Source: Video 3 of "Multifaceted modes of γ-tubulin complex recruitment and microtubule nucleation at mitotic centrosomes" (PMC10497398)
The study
The authors use Drosophila genetics and imaging of third-instar larval brain cells to ask how mitotic centrosomes recruit γ-tubulin complexes and how they nucleate microtubules.

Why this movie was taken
It is the control for cooling-warming experiments on mutant cells. One living mitotic brain cell, otherwise wild type, expresses endogenously tagged EB1-GFP (greyscale), which marks growing microtubule plus ends. The paper says the cell has two centrosomes; they have no separate marker here. A temperature-control chip takes the sample from 20°C to 5°C and back to 20°C. Single panel; widefield z-stacks (300 nm steps) every 1 s, shown as maximum projections. The printed clock is relative to the start of warming (0 s) and runs from -24 s to 24 s. The caption puts the start of cooling at -54 s, before the first frame shown, so it is unsure whether the onset of cooling is included. Temperature changes move the glass and focus was corrected by hand, so shifts in position or sharpness may be artefacts. No scale bar.

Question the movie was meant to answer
How does the EB1-GFP signal behave, over time and in different parts of the cell, when temperature is changed?

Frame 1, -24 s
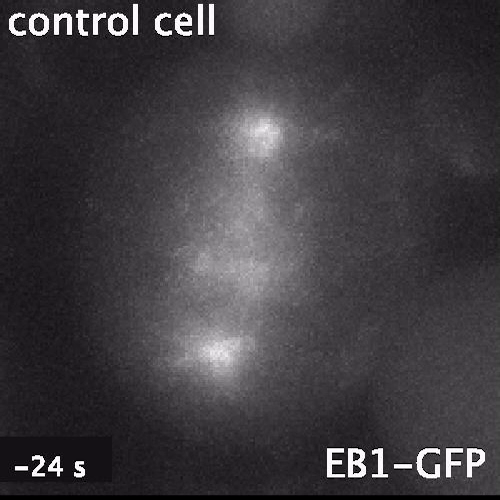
This mitotic brain cell has built a bipolar spindle between its two centrosomes. At each centrosome, pericentriolar material holds γ-tubulin complexes, which template new microtubules. Plus ends then grow outward into the spindle and the astral arrays. EB1 binds the stabilising tubulin cap of a growing end and leaves when growth stops, so EB1-GFP reports ongoing polymerisation rather than total polymer. Other work shows that microtubules also arise around chromosomes and from existing spindle microtubules.

Cold favours tubulin disassembly and slows growth. Cooling and rewarming therefore ask where growth stops, where it restarts first, and how strongly centrosomes drive it.

At this moment EB1 is concentrated at the two poles, where many young plus ends crowd together. Weaker signal fills the spindle between them, with a slightly stronger, irregular band across the middle. That band probably reflects plus ends near aligned chromosomes or kinetochores, suggesting metaphase, although neither is labelled. Individual comets cannot be resolved in this projection.

The caption puts the start of cooling 30 s earlier, but so much organised growth would be surprising after 30 s of cold. In the paper's control cell with a microtubule marker, the polar signal has already fallen below half by then. This is therefore probably the warm, actively growing spindle, although one frame cannot prove it.

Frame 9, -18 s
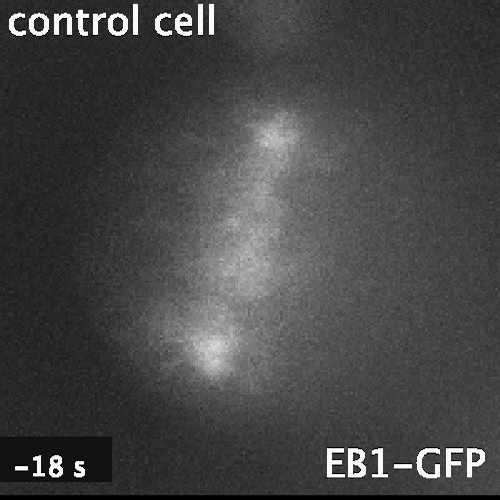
The cell keeps growing microtubules at both centrosomes and through the spindle for most of this interval, and at its end the sample begins to shift, which probably marks the arrival of the cold. In two of the paper's other movies, from cells with a microtubule marker, the same kind of sudden shift falls at the stated start of cooling. Here it appears at -18 s, when the surrounding background brightens unevenly and the cell edge is smeared, as if one stack caught two positions.

Growth has barely changed so far. The patchy equatorial signal shifts from second to second without a steady loss. The upper pole dims by roughly a sixth over the last two seconds, while the lower pole stays within its earlier range and the mid-spindle keeps its strength. A slight loss at one pole could be the first sign of slower tubulin addition, which would shrink the stabilising caps and release EB1 within seconds, but the shift in focus could explain it equally well.

The growing ends are therefore still present just as the temperature probably starts to fall, so this is a baseline against which any later loss can be judged.

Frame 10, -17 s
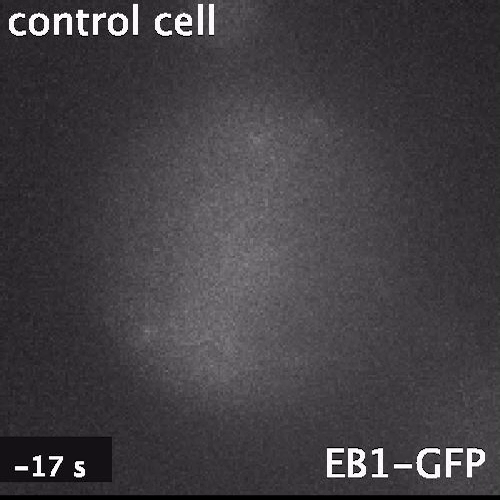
EB1 has suddenly lost most of its concentration at both centrosomes and much of it along the spindle, as expected if plus ends throughout the cell slow or stop together. With too little new tubulin added, the stabilising caps would disappear and EB1 would return to the cytoplasm. In support, the polar contrast falls to about a quarter or less within one second, while a faint elongated band of EB1 still marks the spindle axis, at roughly a third of its former strength. Cytoplasm beside the spindle is slightly brighter than at -19 s. A faint speck remains near one pole and another toward the cell edge near the other, but neither can be called a growing end from one frame.

Defocus must contribute, since the sample moves as the temperature changes and the image is clearly blurred. Blur weakens compact poles more than a broad spindle, so the larger polar loss does not show that centrosomes stopped first. A diffuse signal that persists once focus is recovered would favour true release. EB1 loss reports stopped growth, and cannot show whether the microtubules themselves have depolymerised.

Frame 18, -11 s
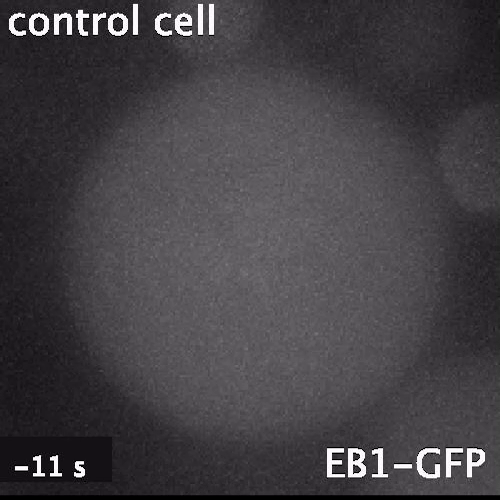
Growing plus ends have now become undetectable throughout the cell: EB1 is spread through the cytoplasm, with no lasting concentration at either centrosome or in the spindle. The cell outline and a neighbouring cell are clearer than at -17 s, yet the poles do not return, so defocus alone is now a poor explanation and real EB1 release is favoured.

The loss takes several seconds to finish. At -16 s a faint elongated EB1 signal still runs along the spindle axis from pole to pole; it halves by -15 s and is nearly gone by about -14 s. Poles and mid-spindle fade together in these last seconds, with no clear order between them. The cytoplasm is now about a third brighter than before, while the summed signal of the field changes little, which fits EB1 moving from microtubule ends into the soluble pool.

Cold has probably pushed tubulin addition below what sustains a stabilising cap, and the spindle microtubules may be shortening, though EB1 cannot show this. In the paper's control cell with a microtubule marker, polymer fades much more slowly, over tens of seconds, so many microtubules may still be present here without growing. The centrosomes probably keep some γ-tubulin complexes, ready to nucleate on warming.

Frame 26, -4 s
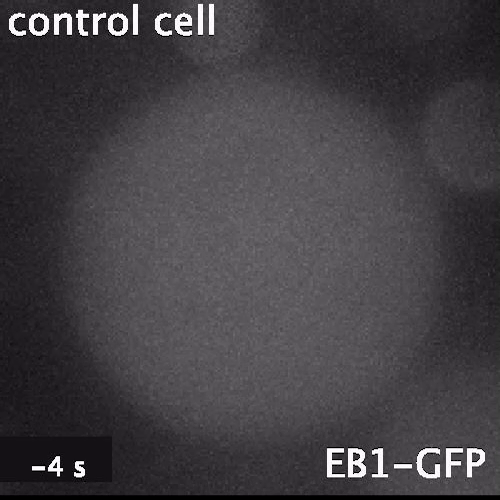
The cell stays in its cold-arrested state: EB1 remains dispersed through the rounded cytoplasm, with no centrosomal focus, spindle outline or comet reappearing over these seven seconds. At the former poles, the remaining contrast is within a few percent of what it was before cooling. This persistence further supports real release. A brief focus jump should have let the poles return as focus shifted and neighbouring cells changed in sharpness, although the soft cell edge means a few weak growing ends could be missed.

EB1 is therefore probably present and soluble, but has almost no stabilising caps to bind. The former spindle region is now no brighter than the surrounding cytoplasm, so the late spindle signal was only a transient remainder. Whether short, non-growing microtubules survive, perhaps in kinetochore fibres or at the centrosomes, cannot be seen with this marker.

Warming has not yet begun, so this even distribution is the baseline: any local rise in EB1 after 0 s should mark where growth resumes, by new nucleation or by regrowth from surviving microtubules.

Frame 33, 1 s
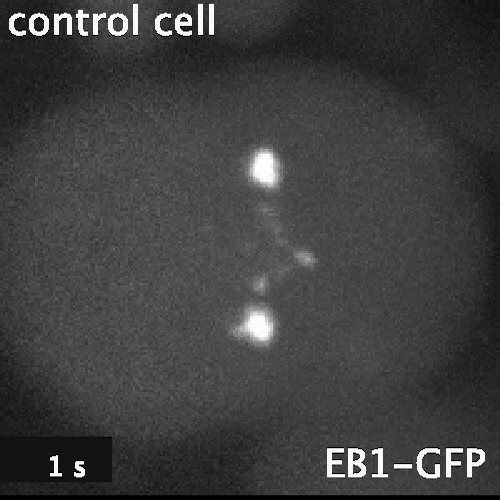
Growing plus ends are now concentrated at both centrosomes, as expected if warming lets tubulin polymerise and their γ-tubulin complexes nucleate many microtubules at once. EB1 is even through the cell at 0 s, then forms two intense, compact foci by 1 s. The lower centrosome already has a short lateral projection, perhaps an early astral bundle. Between the poles, EB1 marks only a faint bent track with a few spots, possibly ends regrowing from surviving kinetochore fibres or starting near chromosomes. The nearly empty spindle beside strong poles means centrosomes dominate the early recovery.

The two foci also lie only about 70% as far apart as the poles did before cooling, so the spindle has probably shortened, or tilted, while its ends were invisible.

The cell outline is doubled in this frame, so one stack caught the sample in two positions as it moved with the warming. The onset could therefore be off by about a second. Foci hidden throughout the cold are unlikely, since in the cold the cell kept a clear, full-width outline with no trace of either pole.

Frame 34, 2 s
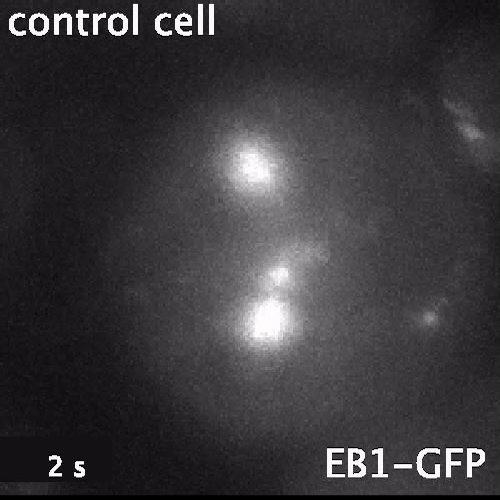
Both centrosomes remain the main sites of microtubule growth as the cell rewarms, probably because their γ-tubulin complexes keep starting new plus ends that recruit EB1. Polar EB1 already exceeds its level before cooling, by at least a third and probably more, because the centres are at the top of the display range. Each focus now has a wide halo, about as broad as the poles had before cooling. This is mostly the usual out-of-focus light around a bright pole, which the mixed frame at 1 s lacked, so it does not yet show an aster spreading. The cytoplasm is dimmer than in the cold, as expected if soluble EB1 is being taken up by new caps, although the change in focus makes this only suggestive.

Growth between the poles is still sparse and uneven. A spot just inside the lower centrosome is stronger, with a faint extension toward mid-spindle, while the track near the upper pole is no longer distinct. The spot may be ends growing on a surviving kinetochore fibre or a bundle leaving the centrosome; these frames cannot separate them. The lower pole's lateral projection is no longer distinct, so calling it an astral bundle remains unconfirmed.

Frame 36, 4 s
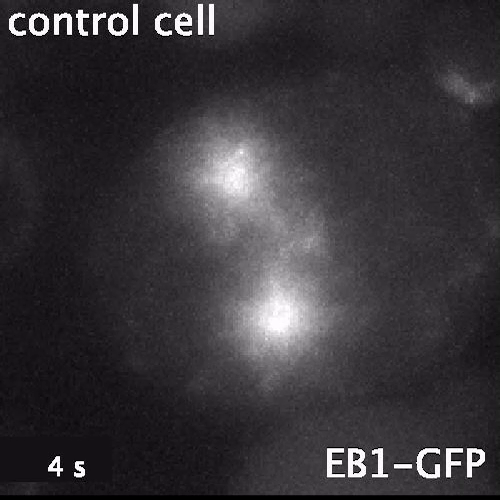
The first crowd of growing plus ends now appears to be spreading away from both centrosomes, as expected if many microtubules began growing almost together and are lengthening outward. The compact EB1 foci become ragged by 3 s, and by 4 s they are broad asters with irregular projections, including one from the lower pole toward the cell edge. From 3 to 4 s the brightest core shrinks by about a fifth at both poles while the outer extent holds, probably because ends move out of the core. Focus still varies, but blur alone would not create these projections. Polar EB1 is now at its strongest, at least 40% above the level before cooling, so many ends are growing in one nearly synchronous burst.

Growth is also returning between the poles: a thin EB1 track leaves the upper centrosome by 3 s, and patchy signal nearly bridges the spindle by 4 s. The spot near the lower pole spreads and disappears as a separate focus. Centrosomal ends invading the spindle could explain this, as could regrowth from surviving kinetochore fibres.

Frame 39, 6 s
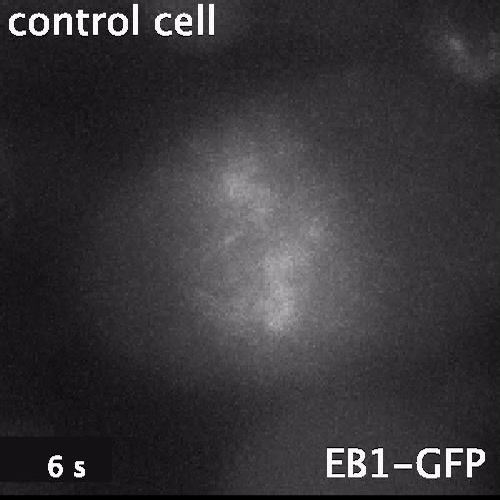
The first burst of centrosomal growth seems to be giving way to growth spread through the spindle, though a focus change makes the balance uncertain. EB1 at both poles drops and broadens by 5 s, and by 6 s each is only a little brighter than the spindle. This would fit synchronous plus ends moving out and cap-bound EB1 being shared among more sites, while fewer new ends start at the centrosomes. However, in other fly cells plus ends advance only a fraction of a micrometre per second, so outward growth alone is unlikely to empty both poles this fast. The brighter cytoplasmic haze and the neighbouring signal's fading point to defocus as a large contributor.

The internal growth is more convincing: EB1 extends inward from the lower pole by 5 s, and at 6 s forms patches across the spindle plus a short, oblique mid-spindle streak. These details remain visible despite the blur. They may be centrosomal ends arriving or microtubules starting near chromosomes; the streak's origin was not seen.

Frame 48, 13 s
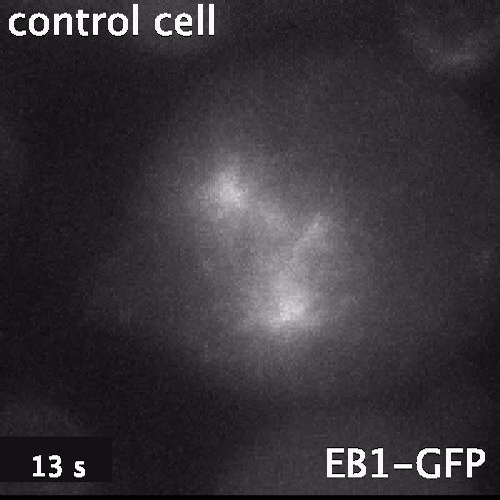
Both centrosomes keep starting many microtubules, so the cell is moving from a first burst of growth toward sustained nucleation and a reconnected spindle. EB1 is again concentrated at both poles by 8 s and stays there through 13 s. It settles at about the level seen before cooling, roughly two-thirds of the 3-4 s peak. The first burst therefore really did subside, perhaps as crowded new ends dispersed and soluble tubulin and EB1 were used up, while the deeper dip at 6 s was probably largely defocus.

Inside the spindle, growing ends are becoming organised into tracks. One runs inward from the upper centrosome, and an arm from the lower centrosome toward one side of mid-spindle recurs from 8 s, becoming a straight streak at 13 s. By 9-10 s the two already meet in a faint but continuous curved bridge. The arm's recurrence suggests successive ends growing along a bundle, perhaps a kinetochore fibre, rather than one travelling comet. Growth is still lopsided, and the mid-spindle streak seen at 6 s has not persisted.

The poles now lie about 40% closer together in projection than before cooling, and their axis has turned by roughly 35°, so the spindle is shorter or has tilted.

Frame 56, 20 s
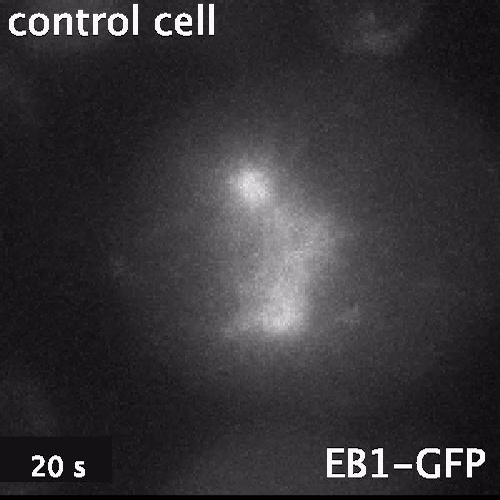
The cell is strengthening microtubule growth through its spindle while both centrosomes keep starting new ends. EB1 stays concentrated at the poles throughout. Between them, the tracks broaden toward one side of mid-spindle by 14 s, a patch strengthens there at 16-17 s, and by 19-20 s the curved bridge is a smoother band whose weakest point is about a fifth brighter than at 9-13 s. This gradual gain fits plus ends arriving from both poles, probably joined by regrowth from kinetochore fibres or new microtubules made near chromosomes or along existing ones; no individual end can be followed to tell these apart.

The straight streak at 13 s merges into this broader array, so my single-bundle reading was too specific. The band still bows to one side, perhaps because chromosomes or surviving fibres guide regrowth there, or because the spindle is tilted.

The lower centrosome has a short outward arm at 18 and 20 s, possibly astral growth. Centrosomes remain the brightest sites, but spindle growth is catching up.

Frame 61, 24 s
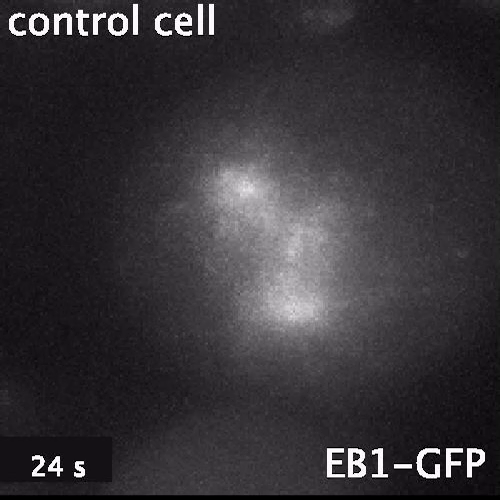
The cell now sustains microtubule growth at both centrosomes and throughout a shorter, lopsided spindle. EB1 stays at both poles from 21 to 24 s; it dims by about a quarter at 21 s and recovers by 24 s. Focus is still shifting, so this shows neither a pause nor a new burst of nucleation. Between the poles the curved band persists, with a recurring mid-spindle patch that becomes a short streak by 24 s. Plus ends probably converge there near chromosomes or kinetochore fibres. By 24 s some signal also spreads beside the upper half-spindle, but one frame cannot establish wider filling.

The lower centrosome's outward arm fades by 21 s, with only a faint trace at 22 s, so it was not a stable astral bundle.

Overall, cold removed growing ends from the whole spindle within about 4 s. On warming, growth was strong at the centrosomes within about a second and overshot its earlier level. A bridge joined the poles by 9-10 s and strengthened slowly afterwards. The two poles persisted, so centrosomes probably retained nucleating complexes, but they ended about 40% closer together in projection. In cold-treated fly S2 cells, microtubules likewise regrow from both centrosomes and kinetochores (PMC9323100), so the spindle ends here may have both sources.

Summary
Centrosomes, with help from chromosome- and spindle-based pathways, generate microtubules whose growing plus ends bind EB1. At -24 s the cell had a bipolar, probably metaphase spindle, with EB1 strongest at both centrosomes. At -18 s the sample shifted, probably as cooling began, and by about -14 s EB1 had left the poles and the spindle. It stayed dispersed in the cytoplasm, which became about a third brighter, until 0 s, probably because cold tubulin could not maintain stabilising caps.

By 1 s, as warming began, both centrosomes were intense EB1 sites, presumably because their γ-tubulin complexes, or short surviving microtubules, supported growth at once. Polar EB1 peaked at 3-4 s, at least 40% above its earlier level, and ragged asters spread. It then fell back to about the earlier level by 9-10 s, when a faint, lopsided bridge already joined the poles. That bridge strengthened by about a fifth by 20 s and persisted to 24 s.

The poles lay about 30% closer together in projection at 1 s than before cooling, and about 40% closer from 7 s onward, while their axis turned by roughly 30°.

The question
In this cell, cooling disperses EB1 from both centrosomes and the spindle within seconds, and warming restores it at the centrosomes first, then between them. The movie answers this clearly for overall loss and recovery (-24, -11, 2 and 24 s) and for strong early growth at centrosomes (1-2 s). A sparse spindle at 1-2 s, patches at 4-6 s, a bridge by 9-10 s and a stronger band by 20 s show the slower spindle recovery.

It answers only partly for exact timing, because sample shifts coincide with both transitions. The caption starts cooling at -54 s, but the shift on the printed clock is at -18 s. The mutant EB1 movie shows the same threefold mismatch, whereas both microtubule-marker movies shift at their stated times, so rates in seconds could be wrong by up to threefold. The movie cannot show which microtubules depolymerised, or whether spindle ends came from centrosomes, chromosomes or surviving fibres. In fly S2 cells after cold, centrosomes and kinetochores both regrow microtubules, and their signals often overlap by 40-60 s (PMC9323100).

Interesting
1. The spindle appears shorter after cooling. In the paper's other control cell, with a microtubule marker, the poles also appear about 40% closer after the cold. Losing interpolar microtubules could let the poles move inward. Confidence is moderate, since tilt also shortens a projection and the axis turned. Measure three-dimensional pole separation with centrosome, tubulin and chromosome markers over several minutes.

2. Centrosomal EB1 overshoots for a few seconds after warming (2-4 s), then returns to about its earlier level by 9-10 s. Released tubulin and EB1, meeting waiting nucleation sites, could produce a synchronised burst that uses up the soluble pool. Confidence is moderate: the display is saturated, so the peak is underestimated, and focus varies. Sum focused z-stacks in many cells, and compare cells with reduced γ-tubulin recruitment.

3. EB1 disappears within about 4 s of the sample shift here, but takes about 15 s in the mutant lacking proteins that help recruit γ-tubulin complexes to centrosomes, where the first spots after warming lie mainly in the spindle. Polymer in the microtubule-marked control fades over tens of seconds, so growth probably stops well before microtubules vanish. Mutant ends, made by other pathways, may resist cold better. Confidence is low to moderate, from one cell per genotype. Repeat with EB1 and tubulin markers in the same cells, stable focus and a recorded temperature.

